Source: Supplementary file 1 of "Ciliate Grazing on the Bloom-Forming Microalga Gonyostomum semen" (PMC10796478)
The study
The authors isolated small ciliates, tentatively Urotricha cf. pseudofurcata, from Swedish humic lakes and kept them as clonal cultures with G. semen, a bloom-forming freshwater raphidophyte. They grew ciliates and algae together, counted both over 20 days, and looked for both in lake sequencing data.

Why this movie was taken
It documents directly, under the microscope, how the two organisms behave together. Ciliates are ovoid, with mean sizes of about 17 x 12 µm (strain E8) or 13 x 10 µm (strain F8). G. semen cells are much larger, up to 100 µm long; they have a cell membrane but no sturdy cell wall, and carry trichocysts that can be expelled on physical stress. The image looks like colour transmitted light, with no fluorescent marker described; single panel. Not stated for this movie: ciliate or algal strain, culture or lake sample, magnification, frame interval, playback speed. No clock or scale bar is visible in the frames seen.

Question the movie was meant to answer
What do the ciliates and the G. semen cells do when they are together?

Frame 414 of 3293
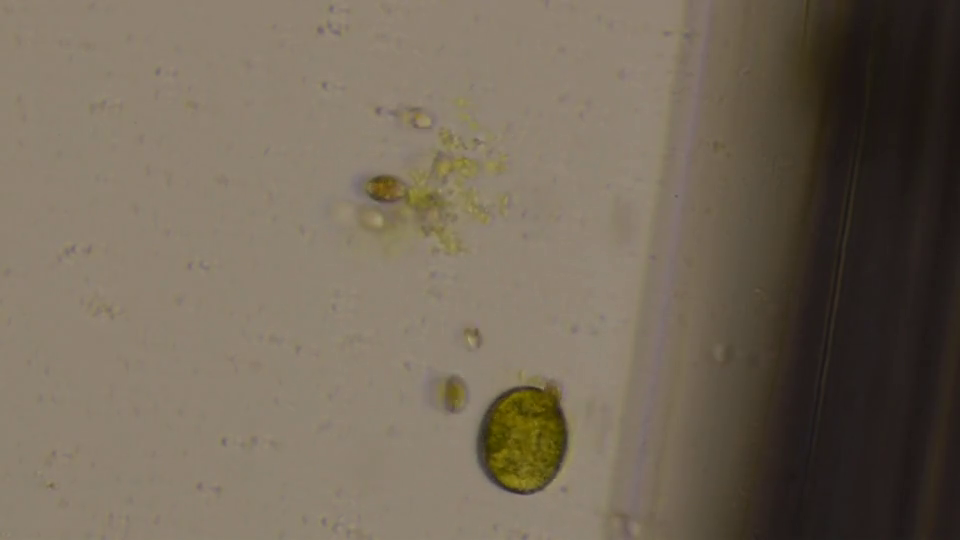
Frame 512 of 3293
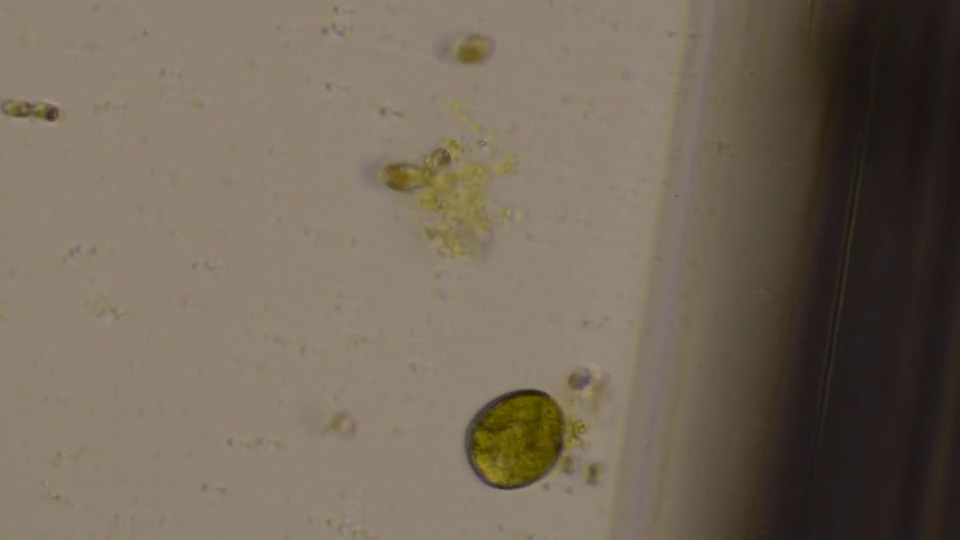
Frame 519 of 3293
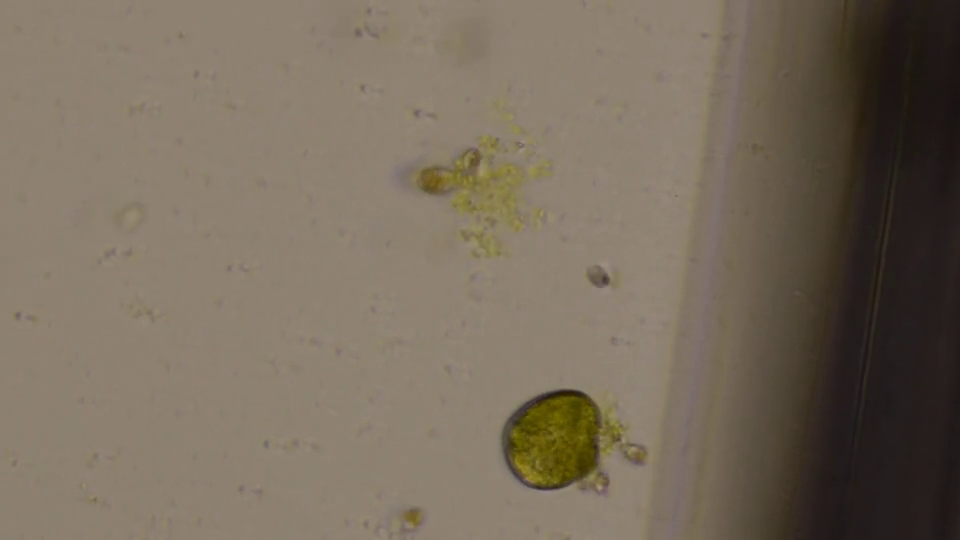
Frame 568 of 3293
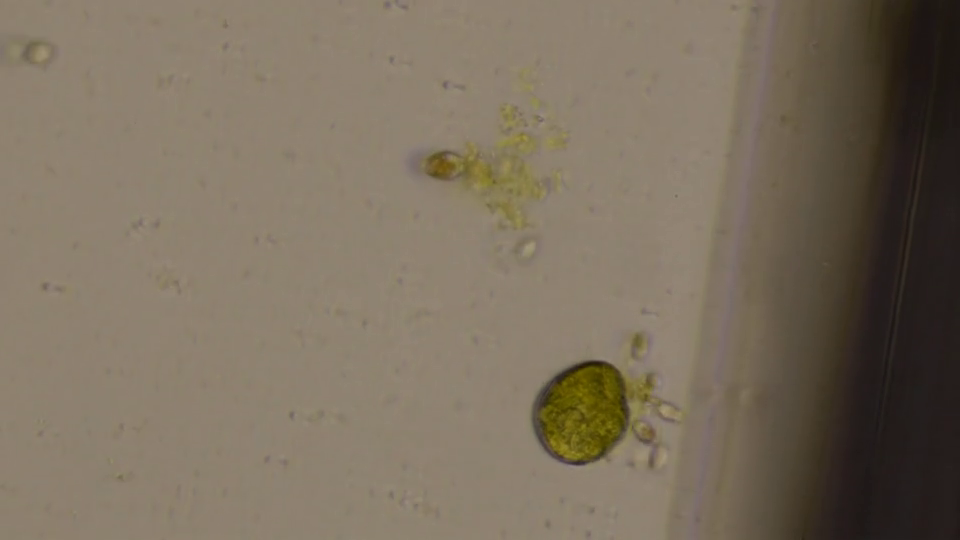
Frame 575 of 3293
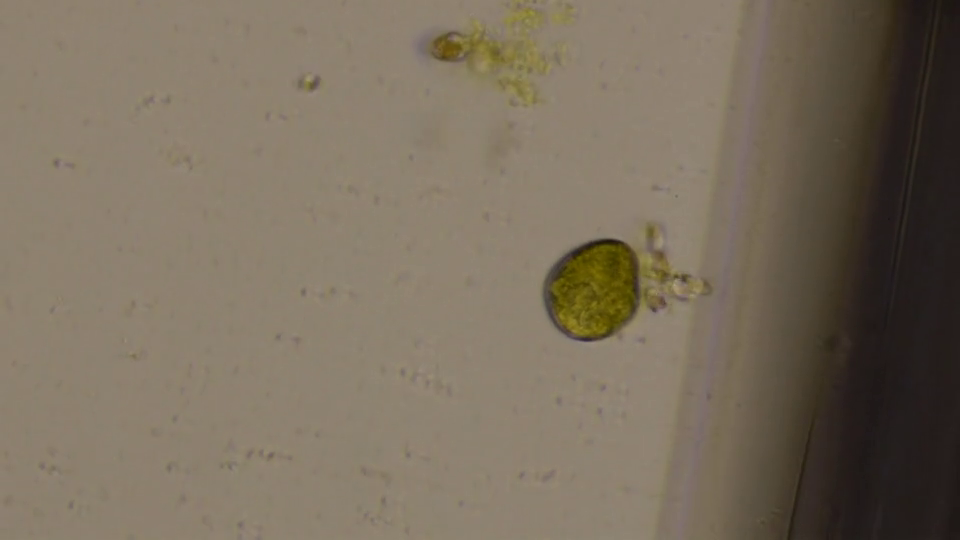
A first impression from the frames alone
Openings tend to start where a ciliate has just touched, yet widen without sustained contact. Per the notes, leaks near 265, 445, 649, 1123, 1639 and 2467 begin at or beside a spot touched within about 24 frames, whereas an arbitrary stretch of margin was visited that often only about a quarter to a third of the time. Large gaps at 1223 and 1693 have no ciliate filling them. Inferred: brief bites, suction or extrusomes may trigger lysis that then spreads by itself. Ciliates could instead sense leaks too small to see, and the alga was already rounded and possibly stressed.

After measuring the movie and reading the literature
Alga's leaks follow ciliate touches, often closing again
In one film of one alga, all six leaks opened at spots that ciliates had probably just touched, although the link fades under stricter scoring; about 95% of touches opened nothing, and five of the six leaks appeared to close before the last one destroyed the cell.

What this film cannot test comes first: it shows one alga, with no ciliate-free control, no membrane dye and no blind scoring. Cause, mechanism and true membrane resealing stay inferred.

A rounded Gonyostomum semen cell is visited by many small ciliates and leaks six times before it falls apart. The first reader proposed that leaks begin where a ciliate has just touched and then spread without it.

Touch and leak are linked, weakly. Two cases are clear: a ciliate tip on the margin at frame 241, a notch there at 253 and a spill at 265; a ciliate on an unbroken rim at 1117 and a breach there at 1123. Scoring moving objects around the margin, 6 of 6 onsets had a nearby contact in the preceding 12 frames, against a base rate near 0.3 at the same angles. That needs the sensitive threshold; stricter ones give 3 of 6 and 1 of 6 with no significance, and a 48-frame window is significant under only one of three nulls. The 649 and 1639 onsets occur in a crowd, and the first site was notched or thin long before its touch. Only 9 of 165 scored contact episodes preceded rim loss.

Holes do widen with no ciliate in the mouth: 19 of 19 viewed frames over three openings. Ciliates nevertheless sit beside the gap or on the spill in several of those frames, and five of every six frames were not decoded, so strict absence of contact is not shown.

'Spreads by itself' is incomplete, because 5 of 6 openings appear to close. In three the raw face is seen becoming smooth and dark-edged in place: after 649, after 1123 and after 1639. The rim measure returns to zero without a focus change in three (253, 445, 649); after 1123 debris keeps it above zero, and after 1639 the final step is focus. Only the opening from 2467 runs to total loss.

My reading for this cell: contact breaches the margin, content extrudes passively, the outline closes, and a late opening fails to close. Weak spots visited by ciliates, crowding, and spontaneous rupture of a stressed cell remain possible.

The source paper already states that ciliates attack the membrane until contents spill and that cells disintegrate in under a minute. The passages read do not mention ineffective contacts or closure; its figures could not be opened, and by caption none shows these events. Nearest opened relative: wound closure in Stentor. The useful test is dye exclusion on attacked and ciliate-free cells at full frame rate.

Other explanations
(1) Weak spot or attraction: ciliates visit shoulders already thin or leaking. For: rim notched at 79-181, thin at 211-235; 4/6 onsets lie at 38-54 deg in the image; 95% of contacts do nothing. Against: full dark rim at the touched site at 1117. About 0.25 as main cause.
(2) Coincidence from crowding. For: 3/6 at threshold 10, 1/6 at 14, weak at 48 frames; crowding at 649, 1123, 1639. Against: significant at thresholds 6-8 within 12 and 24 frames under two nulls. About 0.15.
(3) Spontaneous osmotic or mounting-stress rupture. For: cell rounded from frame 1; passive widening; terminal unzipping at 2617-3049. No control, so not excluded; overlaps with (1) and (2).
(4) Apparent closing is rotation, debris or focus. True for the sudden change at 2371-2390 and possible for the two small openings at 253 and 445, where the cell also turned. Unlikely for 775-955, 1303-1375 and 1693-2017, where the raw face smooths in place. A new dark outline could also be gelled cytoplasm and not membrane.

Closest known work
Nearest: PMC10796478 (opened in passages): same attack, already states that ciliates breach the membrane. Left as new: timing and location of openings, the low yield of contacts, widening with an empty mouth, apparent closure, in one cell. PMC8017755 (opened in passages): Stentor closes cut wounds in about 100-1000 s and leaves some cytoplasm as debris; same kind of whole-cell closure, different organism and wound. Abstract openings only, not opened: PMC6802926 (leakage usually stops in 10-45 s), PMC3252328 (Bryopsis wound repair), PMC3646948 (zooplankton on G. semen), PMC12467011 and PMC11077807 (ciliate toxins or toxicysts), PMC8854374 (Urotricha diversity). My searches found no paper on raphidophyte resealing under attack; search was limited to open-access titles and abstracts.

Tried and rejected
First segmentation gave no output; the second jumped to debris after about frame 1690; replaced by seeded tracking, still wrong in the collapse phase and at about 1650-1760, so contact tests used frames 60-1640 and 1770-2470. The first kymograph run crashed. Onset frame excluded from contact windows so that spilled material is not scored as a contact. Stricter thresholds (10, 14) and the 48-frame window did not support the link. Rim recovery at 2371-2390 rejected as healing: focus step. Gaps near 1000-1120 rejected as openings: out-of-focus debris beside a full rim. No near-identical consecutive frames; large changes at 517-523, 571, 1531, 1645 are view shifts, treated as stage moves. Contacts shorter than the 6-frame sampling are missed.

